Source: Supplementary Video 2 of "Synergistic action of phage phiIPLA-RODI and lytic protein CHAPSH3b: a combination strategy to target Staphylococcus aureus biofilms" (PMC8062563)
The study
The authors treat biofilms of the bacterium Staphylococcus aureus with two phage-based antimicrobials, alone or together, and test what each treatment does to the biofilm. One is CHAPSH3b, a purified chimeric protein built to cut the bacterial cell wall. The other is phiIPLA-RODI, a virulent phage that infects staphylococci.

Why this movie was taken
It follows one biofilm of S. aureus strain V329 during treatment with both agents together. A companion movie (Video 1) shows CHAPSH3b alone. The biofilm was grown for 24 h at 37 °C, washed, then given medium (TSB) with CHAPSH3b (8 µM) and phage (1 × 10^9 PFU/ml in the legend; the methods say 5 × 10^9). It was filmed at 37 °C on an inverted microscope. The view is a single greyscale panel of transmitted-light appearance; no fluorescent marker is mentioned for the time-lapse. One image every 15 min; the printed clock (h:min:s) runs from 0 to 23 h. Scale bar 25 µm.

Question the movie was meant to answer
How, if at all, does the bacterial cover of the surface change over about a day of combined treatment?

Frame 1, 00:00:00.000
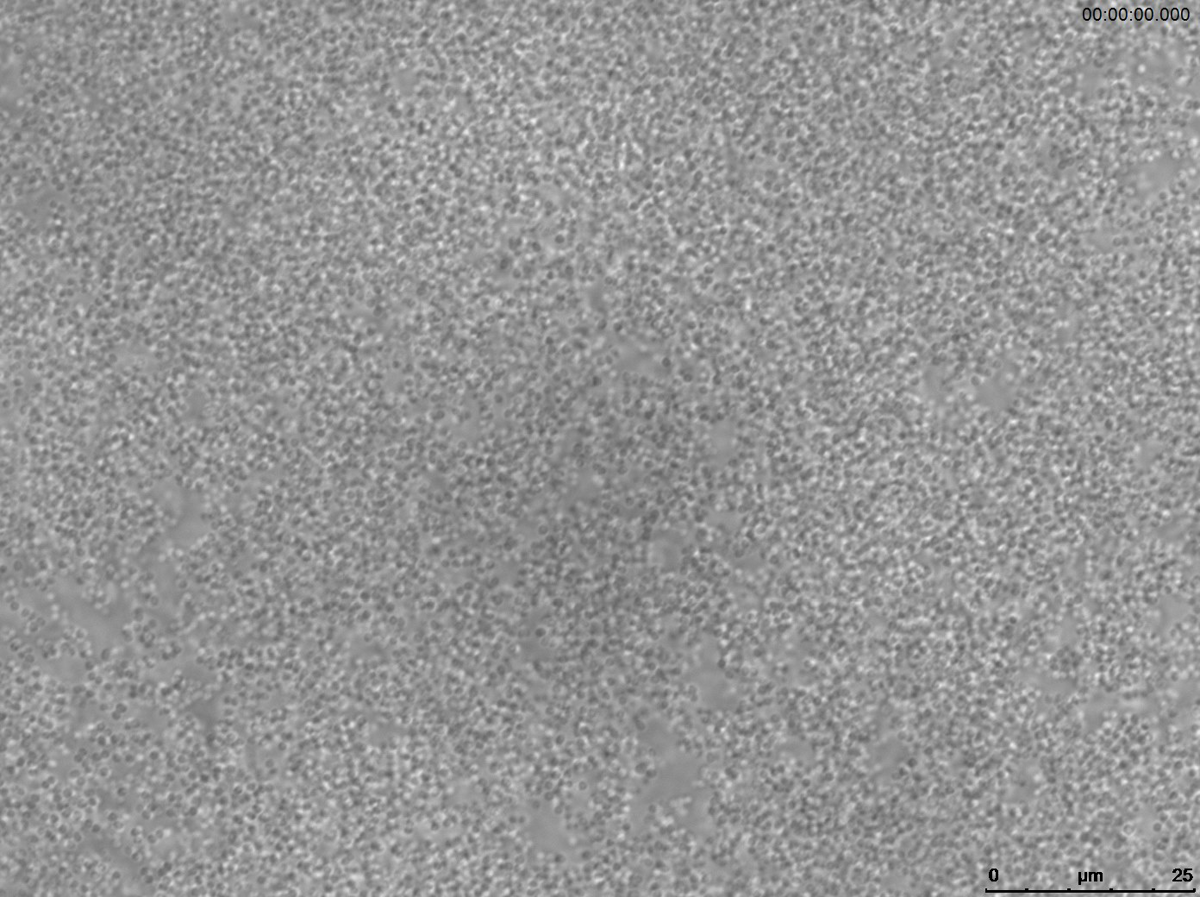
The system is a day-old biofilm of *Staphylococcus aureus*, in which round cells about 1 µm across stick to the surface and to one another. In strain V329, earlier work credits much of this cohesion to the surface protein Bap; the matrix itself is not resolved here. Each cell resists its own turgor with a thick peptidoglycan wall, and both agents exploit that dependence. CHAPSH3b cuts the wall from outside, so it should burst cells quickly without needing them to be active. The phage must adsorb, replicate and lyse its host from within, so it depends on metabolically active cells but can multiply and spread. They could complement each other, or the enzyme could destroy hosts the phage needs. Fresh TSB also feeds any survivors, so the cover over the day reflects killing and detachment set against regrowth.

At time zero the biofilm is still a nearly continuous carpet of tightly packed cocci, many with distinct dark outlines, broken only by cell-poor gaps a few micrometres wide. Those gaps are probably uneven growth or losses during washing, though very early lysis cannot be excluded. Transmitted light shows cell bodies, not viability, so intact-looking cocci may already be damaged or infected.

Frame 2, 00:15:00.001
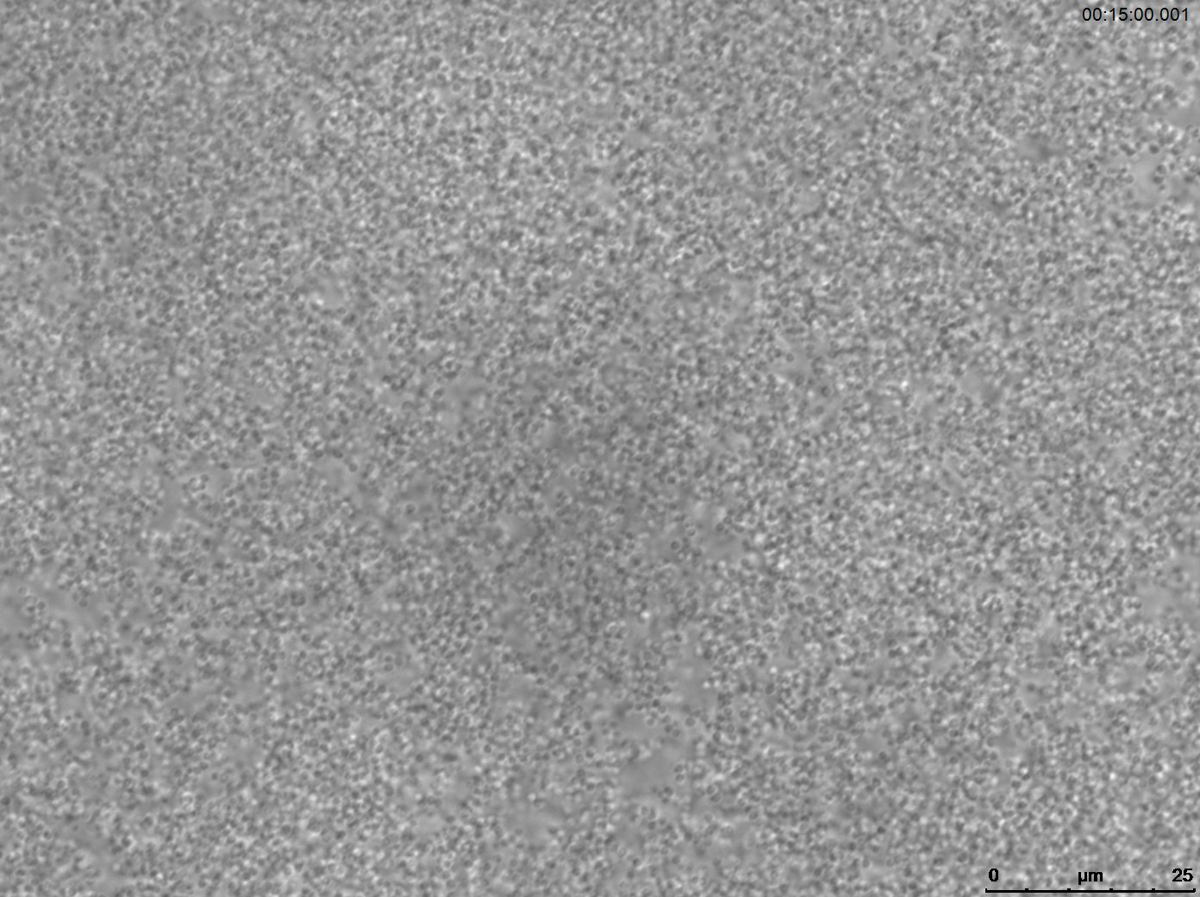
The biofilm holds together through the first 15 minutes: the cocci still form a nearly continuous carpet, and no patch has been cleared. Wholesale lysis by CHAPSH3b is therefore not visible at this scale, although partly cut walls or scattered deaths would be missed. In dilute suspensions of another strain, CHAPSH3b cut viable counts by more than four logs in 2 minutes (PMC6989612), so the contrast is striking. The enzyme may be slowed by diffusion through matrix and packed cells, or soaked up by the outermost walls; killed cocci may also keep their shape for a while. The phage has probably had time only to adsorb and begin infection, since the related phage K needs 30 to 35 minutes to release progeny in growing cultures (PMC9241854).

The whole layer has shifted by about 2 µm as one sheet, and its larger cell-poor gaps have travelled with it. Several look smaller or less sharply bounded, but a change of focal plane could explain that and the softer cell outlines, so I would not read it as gap filling, cell movement or wall damage.

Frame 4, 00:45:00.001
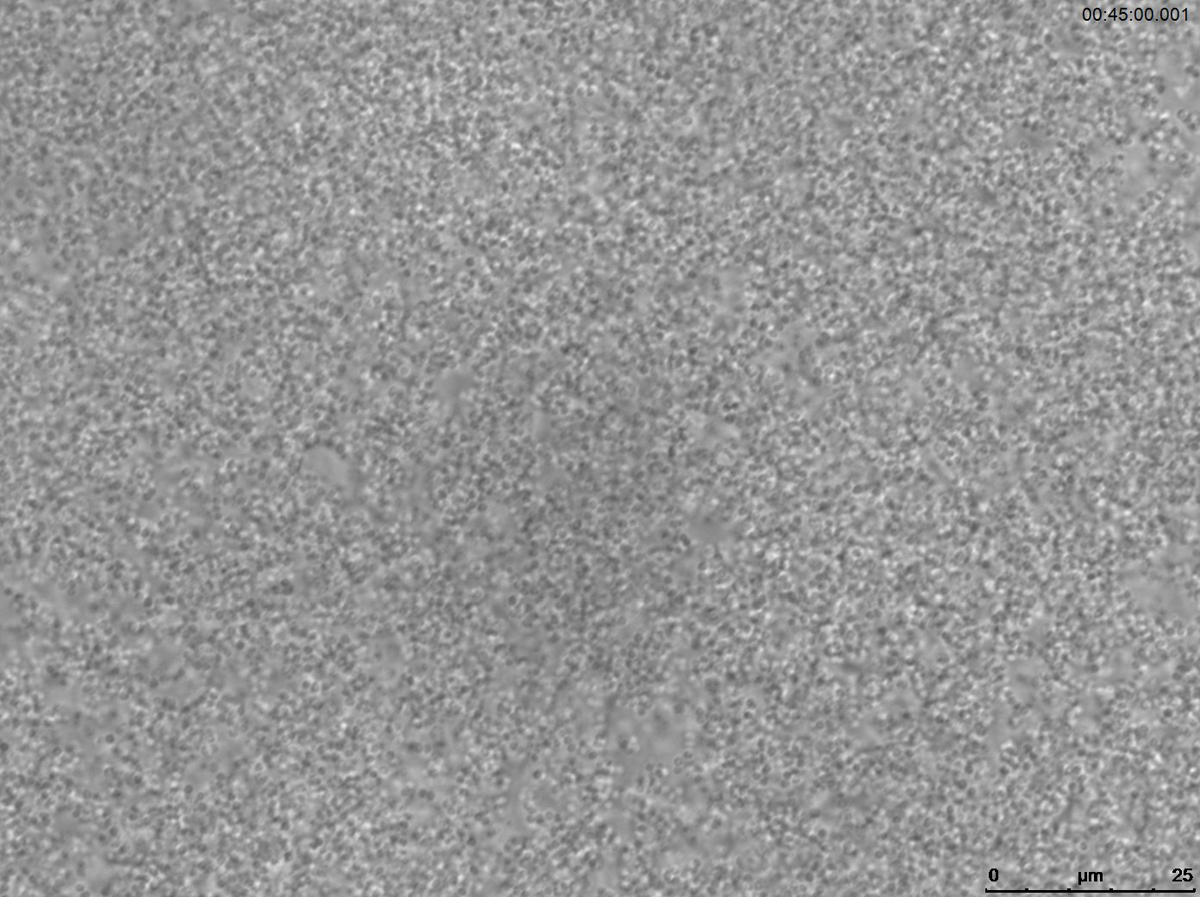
The biofilm still withstands the combined treatment at 45 minutes: cocci cover nearly the whole surface, and the gaps have not merged into a cleared area. Most of the layer is becoming steadier, since many cocci can be followed among the same neighbours from one image to the next. Change is local: a larger gap low in the biofilm has widened and now contains scattered, partly blurred cell bodies. Small-scale lysis or release of loosened cocci could both open it, and images 15 minutes apart cannot separate them.

Persistence of the carpet does not show that the enzyme is inactive. CHAPSH3b may be cutting walls in the more exposed cells while those against the surface stay intact, or killed cells may remain trapped in the matrix. In growing cultures, phage K releases progeny after 30 to 35 minutes (PMC9241854), so the first bursts could have begun in active hosts. Cells in a day-old biofilm are probably slower, and many infections could still be hidden inside intact-looking cocci. No burst is identifiable here.

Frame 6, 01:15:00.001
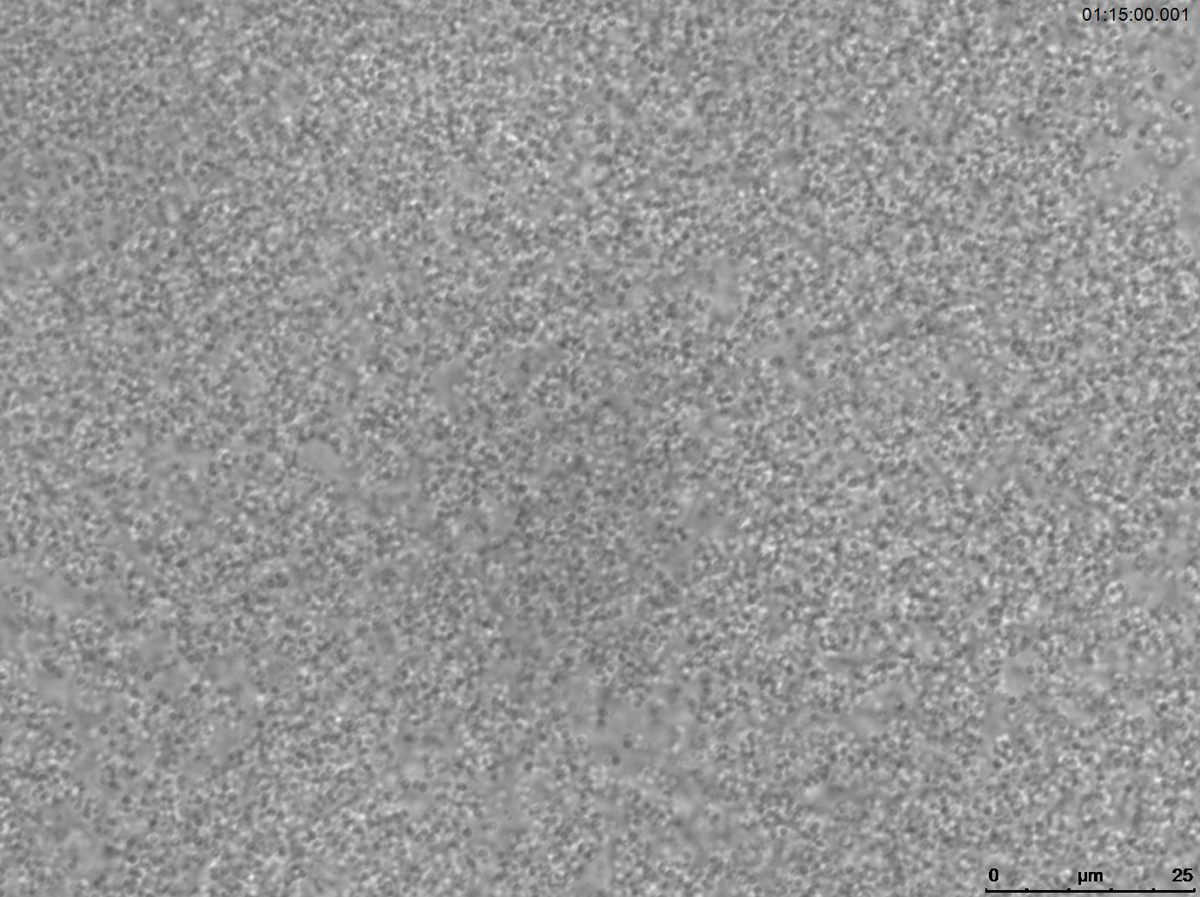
The biofilm is just beginning to loosen: its cocci still cover almost the whole surface, and the change since 45 minutes is small and spread over both intervals rather than concentrated in the last one. Cell-poor area rises only from about 3.5 to 4.5 per cent of the surface, mostly by slight widening of existing gaps low in the biofilm and along one margin of the view. Most cocci keep their neighbours, so no general rearrangement accompanies this. A slight focus change could contribute at this size of effect.

The loss is scattered and partial, so cells probably differ in exposure to the agents or in susceptibility. CHAPSH3b may have cut enough wall for turgor to burst some cocci, with gap edges giving it easier access. A first round of phage lysis is also possible by now: phiIPLA-RODI has released progeny by 60 minutes in growing *S. aureus* cultures (PMC5923447). Weakened cells could simply detach. Cover alone cannot separate these causes, and no individual burst is resolved.

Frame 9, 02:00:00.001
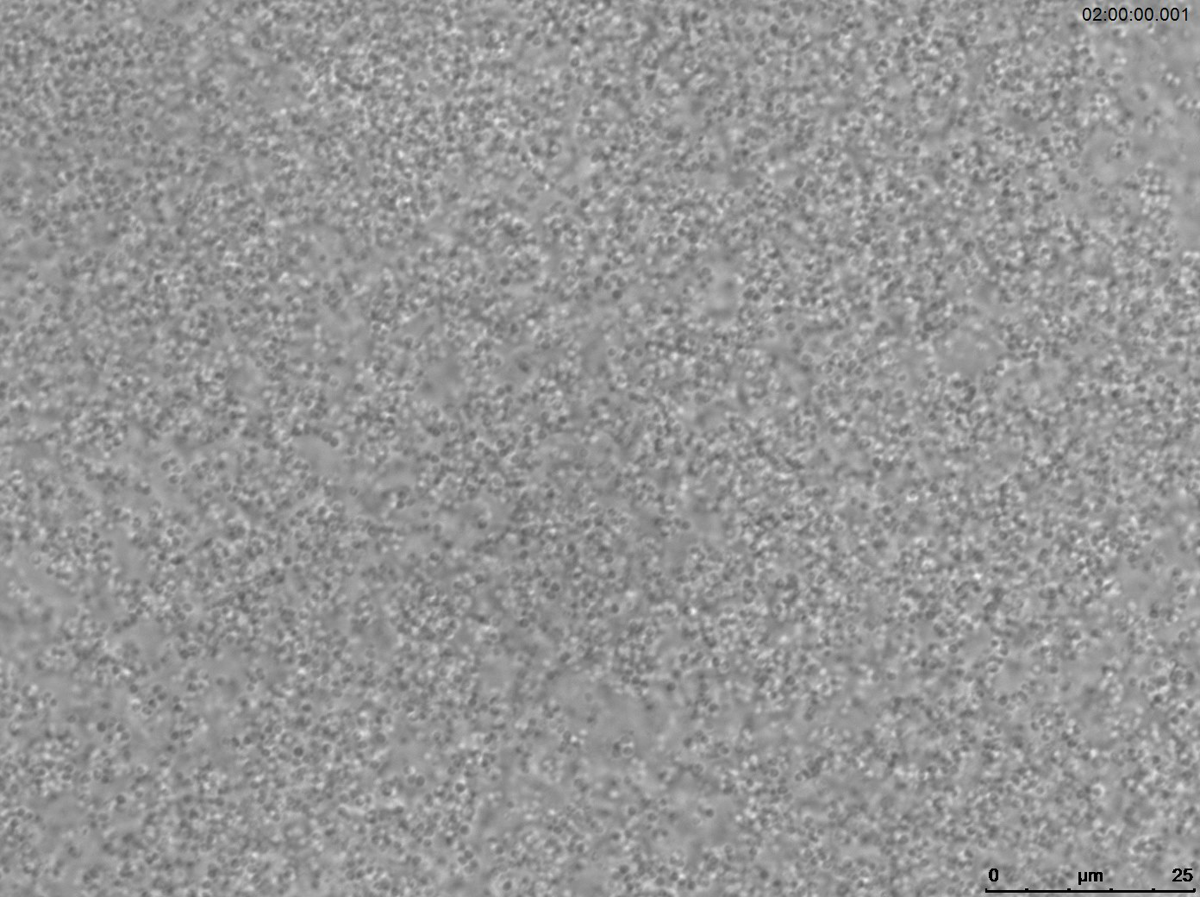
The biofilm keeps losing cells faster than the survivors replace them, and the loss is gradual rather than a sudden collapse. Between 1 h 15 and 2 h the cocci become more sparsely packed. Cell-poor patches low in the biofilm and toward its margins spread and begin to connect, and a new one a few micrometres wide opens within formerly dense packing. Because the thinning builds up over successive images, real loss is now more likely than the focus change I allowed for earlier.

The remaining cocci still form a broad, porous layer, more of them standing apart as single cells or small groups. Probably wall cutting and phage lysis remove individual cells, which frees their neighbours and opens paths for both agents deeper into the layer. Phage added at this density could infect many sites at once, so scattered loss does not single out the enzyme. Detachment remains possible, and the surviving cocci may not all be viable.

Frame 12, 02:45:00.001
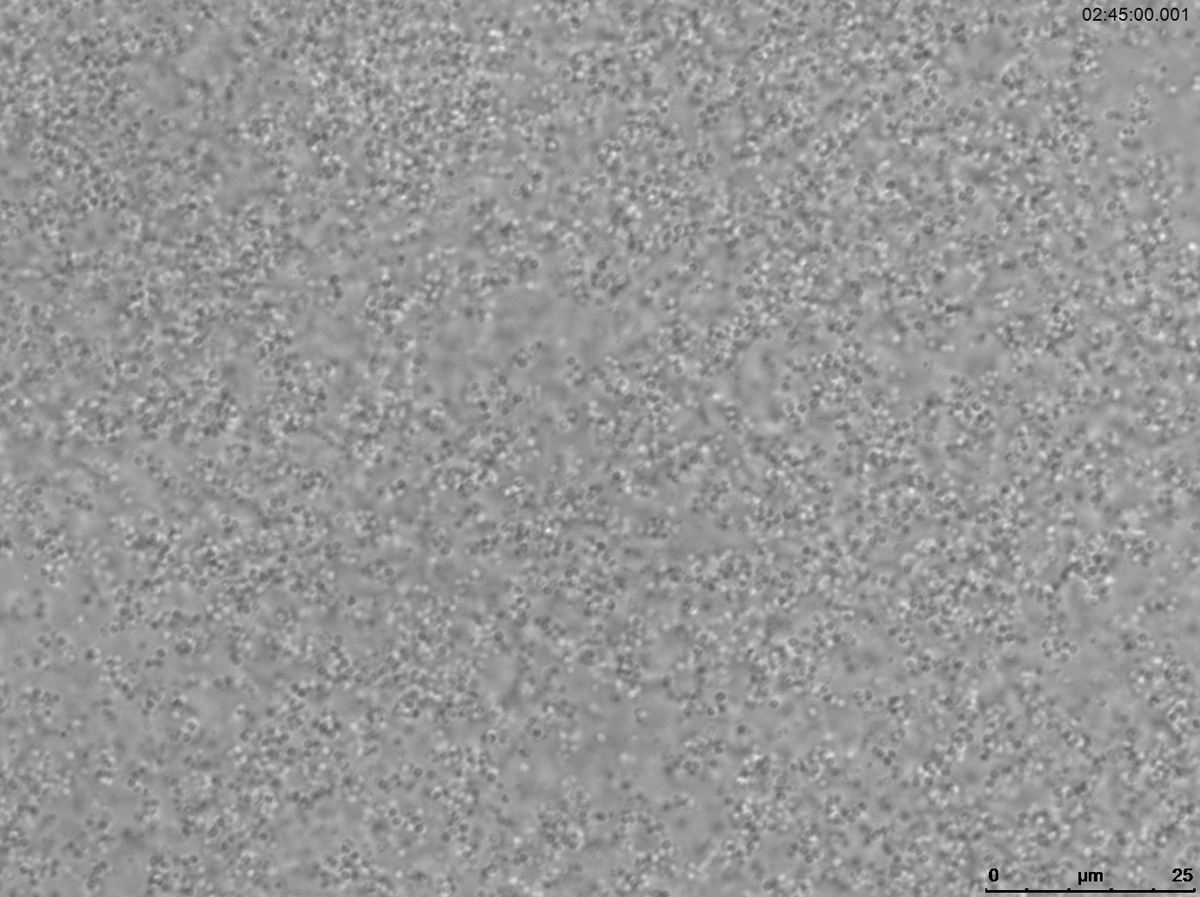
The biofilm is breaking from a porous sheet into clusters of cocci, so removal still outpaces regrowth across the whole field. Between 2 h and 2 h 45 cells are lost step by step, most clearly after 2 h 15. Gaps widen and join into irregular channels, not only low in the biofilm and at its margins but now also through its formerly dense middle. Many survivors sit in small groups or as single cells with clear round outlines.

This steady, field-wide thinning fits cells dying at different times, as expected if enzyme exposure, wall state and phage infection stage vary from cell to cell. A single synchronous phage burst would probably have given a sharper drop. Phage progeny may now be adding infections, but the frames cannot show this. The remaining groups may be held by matrix or cell-cell adhesion, or may simply be less susceptible. Faint, blurred texture in the gaps could be lysed remnants, matrix or out-of-focus cells, so cleared areas need not be bare surface.

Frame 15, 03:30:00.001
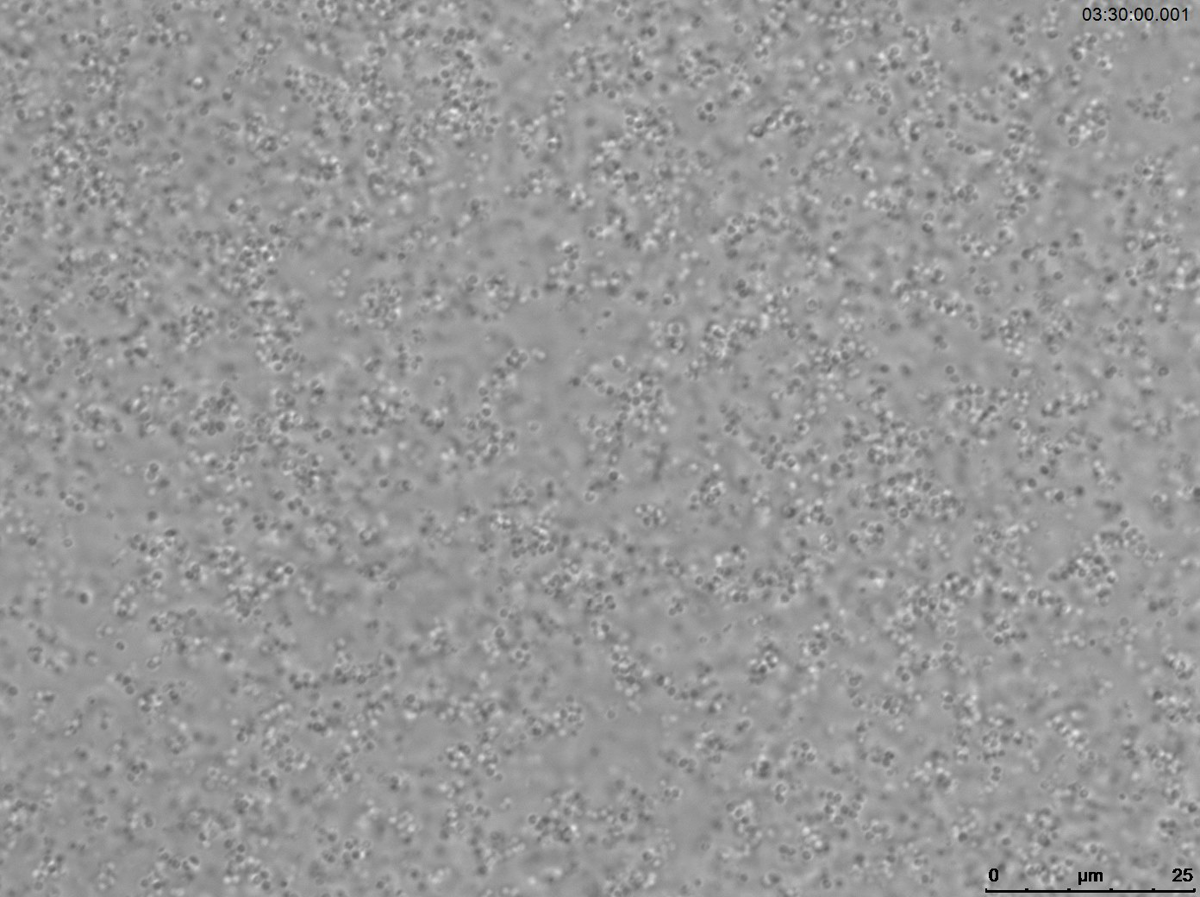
The biofilm is now being reduced to islands of cocci, as losses continue steadily between 2 h 45 and 3 h 30 with no sign of recovery. The gaps join into a connected open network around small clusters, and even the dense stretch high in the field, which had held out best, has thinned clearly. Several clusters stay roughly in place while losing members, so the layer seems to erode largely cell by cell rather than shed whole clumps. That favours lysis or release of single cocci over sloughing, although cells that drift away between images would look the same as cells that burst.

The clusters are probably anchored by remaining matrix and adhesins. As they shrink, more of their walls face the medium, which should ease access for CHAPSH3b and phage alike. Enough time has passed for more than one phage cycle, but the lack of accelerating loss gives no clear sign of amplification. Blurred specks between islands may be loosened cells or debris.

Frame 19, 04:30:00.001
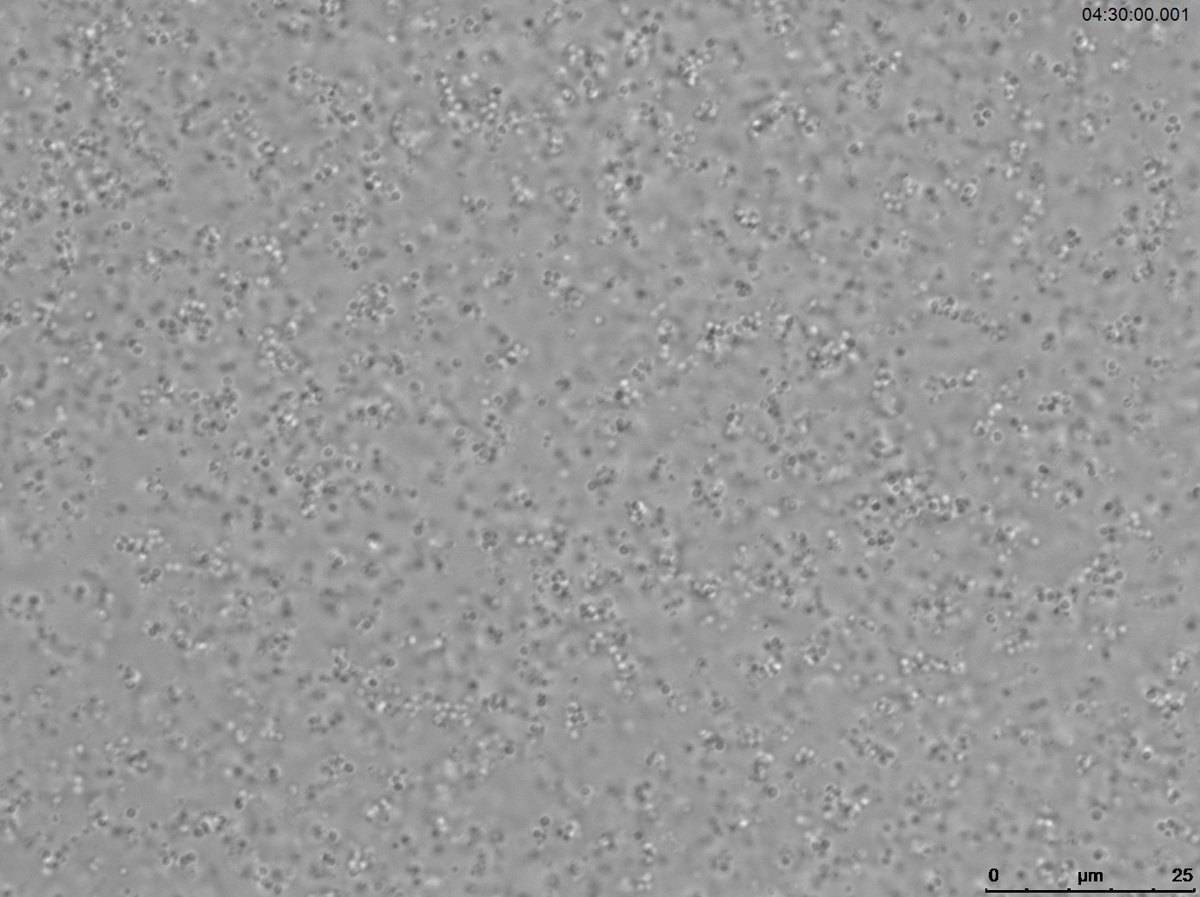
The biofilm keeps eroding: between 3 h 30 and 4 h 30 its islands shrink to small groups, short rows and single cocci, with no patch visibly refilling. The loss continues from image to image without a sudden collapse. *S. aureus* normally divides in changing planes and forms clusters, so the short rows are probably what remains of larger groups after their neighbours went, rather than newly grown chains.

Survival is uneven even among neighbours. A few groups hold their positions through the whole hour, while cocci around them vanish. Local differences in adhesion or matrix could anchor them, and thicker or altered walls, or slow metabolism that delays phage replication, could prolong their survival. Some may equally be dead cells that have not yet broken up. As hosts become sparse, locally released phage should meet fewer new cells, although the high starting dose may already have infected most of them. The separate contributions of enzyme and phage remain unresolved.

